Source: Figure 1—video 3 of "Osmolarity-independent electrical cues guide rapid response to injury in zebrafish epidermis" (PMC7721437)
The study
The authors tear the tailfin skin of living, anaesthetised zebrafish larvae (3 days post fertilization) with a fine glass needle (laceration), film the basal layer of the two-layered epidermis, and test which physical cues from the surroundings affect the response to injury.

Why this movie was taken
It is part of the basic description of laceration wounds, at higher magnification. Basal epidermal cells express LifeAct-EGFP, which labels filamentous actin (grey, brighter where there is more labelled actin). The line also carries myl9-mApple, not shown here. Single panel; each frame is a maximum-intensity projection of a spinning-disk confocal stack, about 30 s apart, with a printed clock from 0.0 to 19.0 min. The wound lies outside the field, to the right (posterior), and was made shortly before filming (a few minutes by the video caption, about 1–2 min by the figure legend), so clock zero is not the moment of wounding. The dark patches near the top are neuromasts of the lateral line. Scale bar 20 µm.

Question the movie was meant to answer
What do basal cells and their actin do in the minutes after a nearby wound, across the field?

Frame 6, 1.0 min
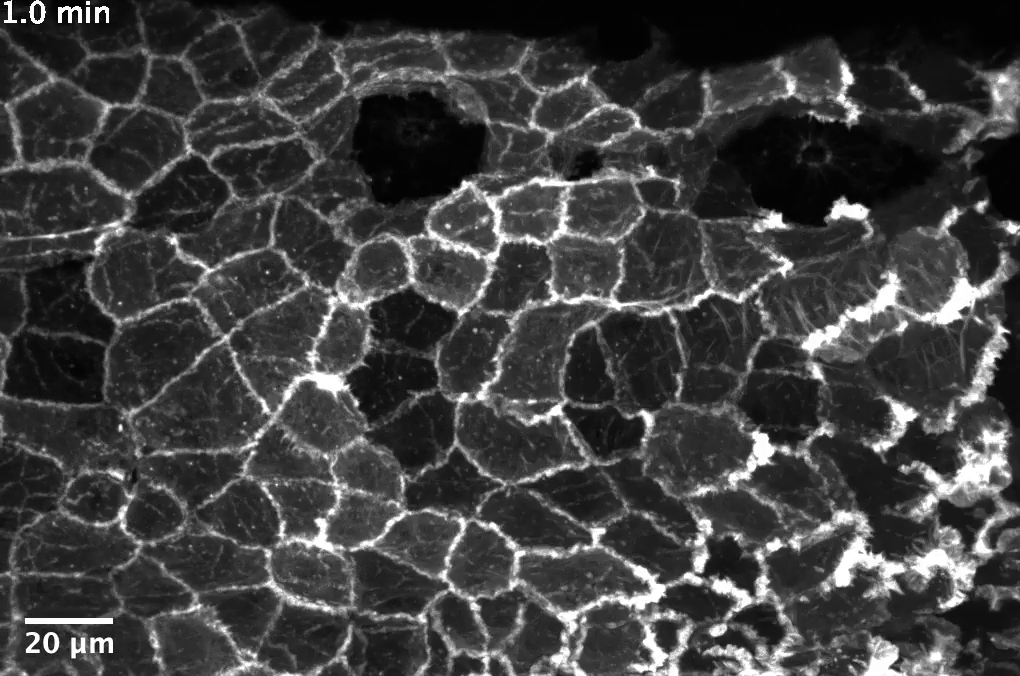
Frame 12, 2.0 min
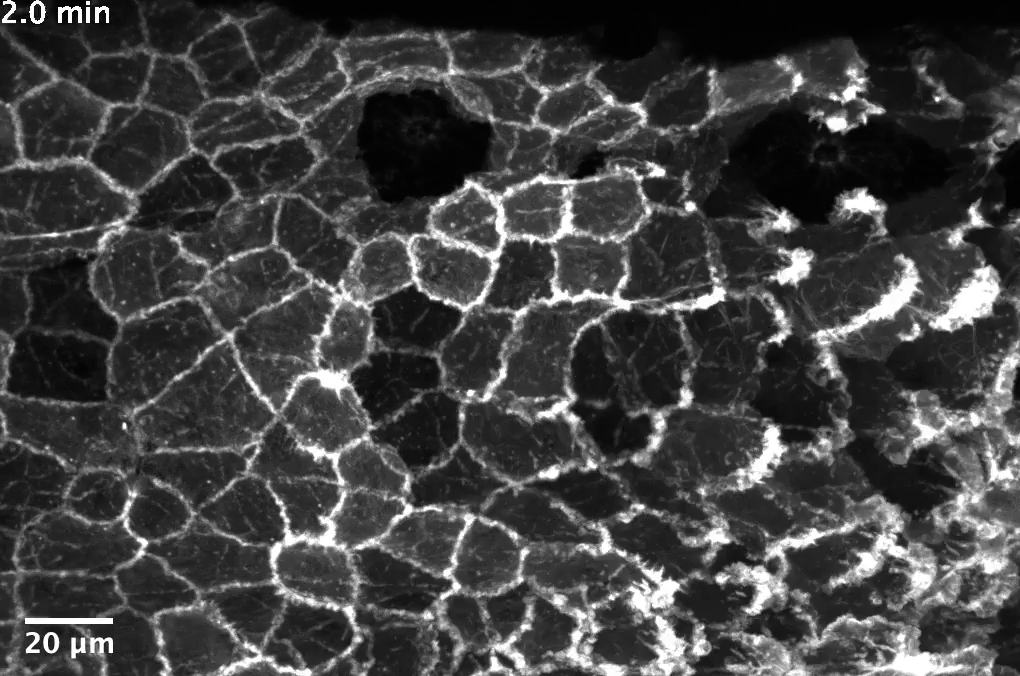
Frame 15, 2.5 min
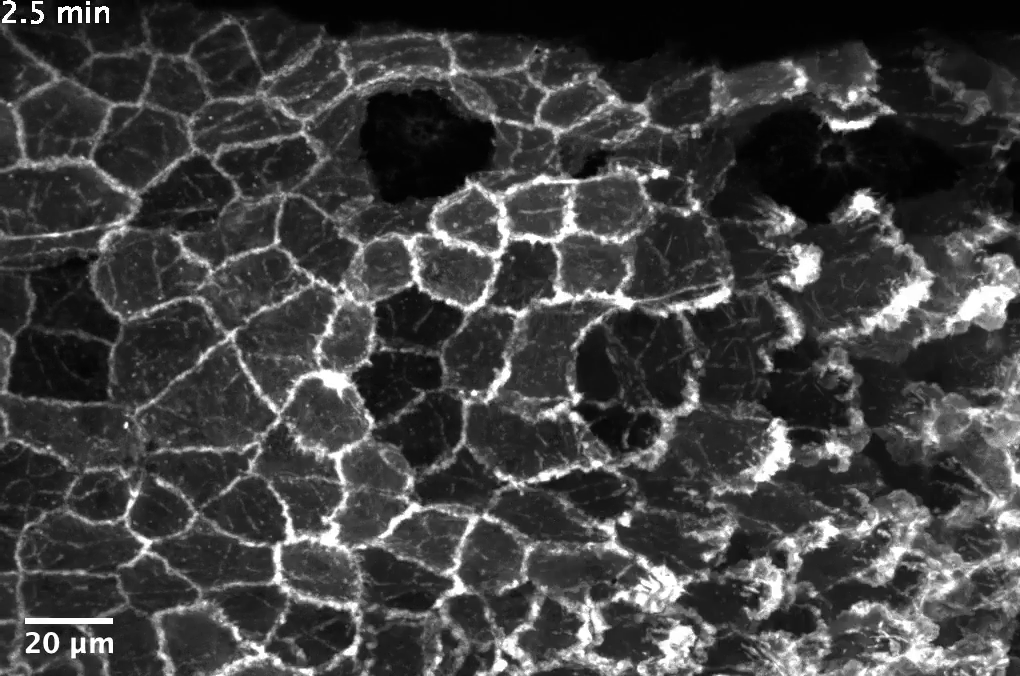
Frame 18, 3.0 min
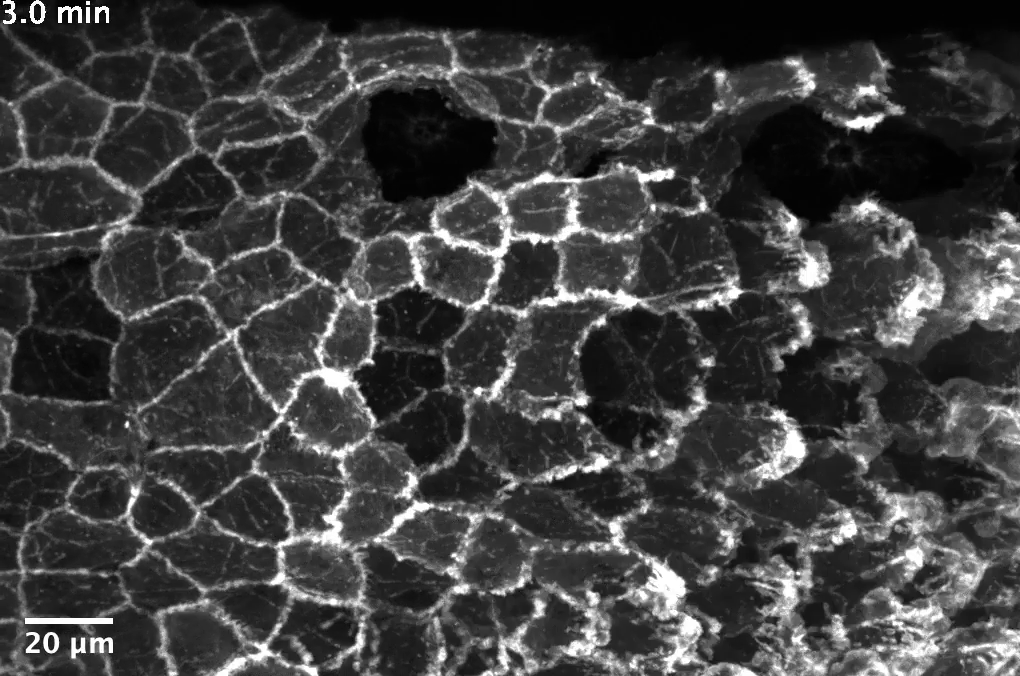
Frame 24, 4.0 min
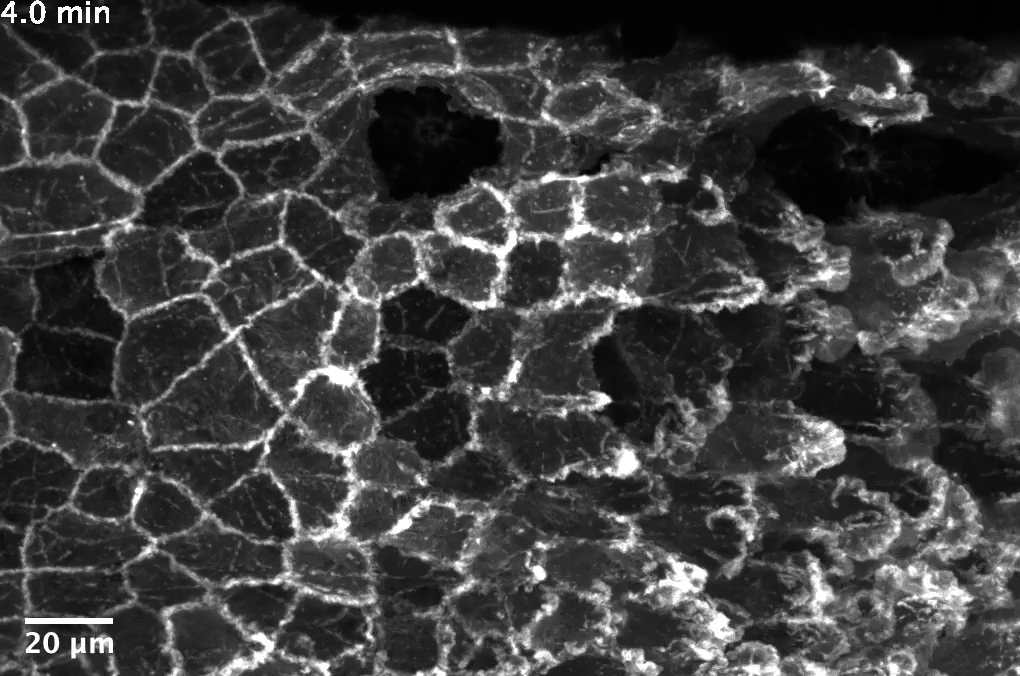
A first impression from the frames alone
A zone of diffuse interior F-actin appears to travel forward ahead of crawling. Seen: borders first sharpen and thicken. Cell interiors then become mottled and brighter as the borders blur, and only later do clear wound-facing crescents form. At about 5 to 7 min this frosted look is strongest in cells posterior and ventral to the anterior neuromast. At about 8.5 to 11 min it is strongest farther forward, around the bright vertex, while the first group has moved on to crescents and fans. Inference: this may be a transient wave of medial or basal cortical actin, a preparatory state passed cell to cell or set off by a spreading cue. Thin lamellae sliding over or under neighbours could give the same look in projection.

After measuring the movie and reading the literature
Cell edges blur before wound-facing crescents form
In one zebrafish movie, 23 of 35 skin cells tracked near a wound became brighter in the middle for actin as bright signal left their edges, but the movie cannot tell whether the extra signal is the cell's own or comes from overlapping neighbours.

After a tear in the fin, basal skin cells sharpen their borders, then lose them, then form wound-facing crescents. The reader asked whether the frosted look in between is a wave of interior actin running ahead of crawling. The test that would settle whose actin it is, xz sections or a mosaic field filmed from before wounding, is not available, so the cause stays open.

The frosted stage is seen in 23 of 35 tracked zone cells (core rise at least 1.3-fold, median 1.59); three quiet controls stay below 1.2. Twelve of 35 do not frost. Sixteen of the 23 peaks fall after 8 min, where tracks are less sure. Spread away from the wound is a weak trend, 27-36 um/min, and depends on the threshold; it resembles the paper's 40 um/min migration wave, so no separate signal is required.

It is not generally ahead of crawling. In 11 of 13 frosting cells with measurable wound-ward motion, motion came first or together; ten others frosted while barely moving. That it precedes crescents is an impression by eye.

Some results favour spreading borders and overlapping lamellae. Total light over a 9-um-radius disc is unchanged (0.98; 1.03 in the 10 least saturated cells) while the core brightens, although a narrower disc shows a net gain of 1.26. In dark cell 34 haze sweeps in from bright cell 55. One mosaic cell, whose unlabelled neighbours cannot add light, keeps a nearly flat core while it polarises; it is one cell, already active at its first frame.

Other results do not. Neighbour brightness does not predict the rise, while own brightness goes with absolute gain, a relation partly built in. The rear-side bias, 18 of 23 frosted cells, also appears in 11 of 12 cells that did not frost, so it cannot identify the source. Cells 57 and 98 show a whole-cell mesh. Oblique borders, which belong to both cells, would fit both sets of facts (inference).

The paper describes ruffling, lamellipodia and distant polarisation, and plots LifeAct change without separating borders from interiors. Its Figure 1D shows the blurred stage without comment. The sequence appears by eye in two freshwater laceration movies and stays near the cuts in one isotonic panel. A wound-triggered intercellular actin wave is known in Xenopus. I judge this most likely an intermediate of a known response.

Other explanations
1. The cell's own medial or basal cortical actin rises for a while, with junctional actin moving inward: about 0.35. For: gain follows own brightness, not the neighbour's; whole-cell mesh by eye in 2 cells, 57 and 98; constant total over a wide disc fits equally; 10 of 23 frosting cells barely move. Against: 0 of 1 mosaic cells shows it; 12 of 35 zone cells do not frost. Untested: preparatory role, relay from cell to cell, calcium or Rho link; in 11 of 13 moving cells it was not first.
2. Focus, drift, bleaching or display change: about 0.05. Against: neighbouring cells rise and fall in the same frame, controls stay at 1.0-1.2, small drift.
3. Tissue compression, bright cells entering fixed positions, or late tracks slipping onto brighter cells: about 0.1. The first two can explain the bright column near x 380; slipping matters for the 16 peaks after 8 min, less for the 7 before. These can act together.

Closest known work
Nearest opened: PMC7721437 (source; passages and figures): same movie, ruffles to lamellipodia and a migration wave; what is left is the separated core-versus-border time course, in 23 of 35 cells of one larva. PMC10918254 (opened, passages): Xenopus gastrula wounds send wave-like apical F-actin rises through neighbours, closely following calcium; same in being wound-triggered and multicellular, different in tissue, apical location and calcium link. PMC11361710 (opened, passages): larval zebrafish burns, basal keratinocyte leading-edge lamellipodia and Arp2/3-dependent movement; no interior rise in the passages read. PMC8784505 (search abstract only, not opened): cryptic lamellipodia dynamics in MDCK sheets, the mechanism favoured here.

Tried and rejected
Fixed-position median, percentile and contrast maps: confounded by mixed expression and motion. Onset against distance: threshold-dependent. Rear-first filling as evidence for overlap: dropped as specific evidence because non-frosted cells show it too, 11 of 12. Dorsal v ventral comparison: no bias (15 of 23, p 0.36), so the rear bias is directional. Neighbour-brightness prediction of overlap: failed. Light balance: depends on radius, 1.26 at 5.7 um, 0.98 at 9, 0.96 at 12.5. Aligned profile: centred on selected peaks, so partly selected. Wide-field interior maps: cells too small; transection panel has contrast jumps. A check failed on a syntax error.

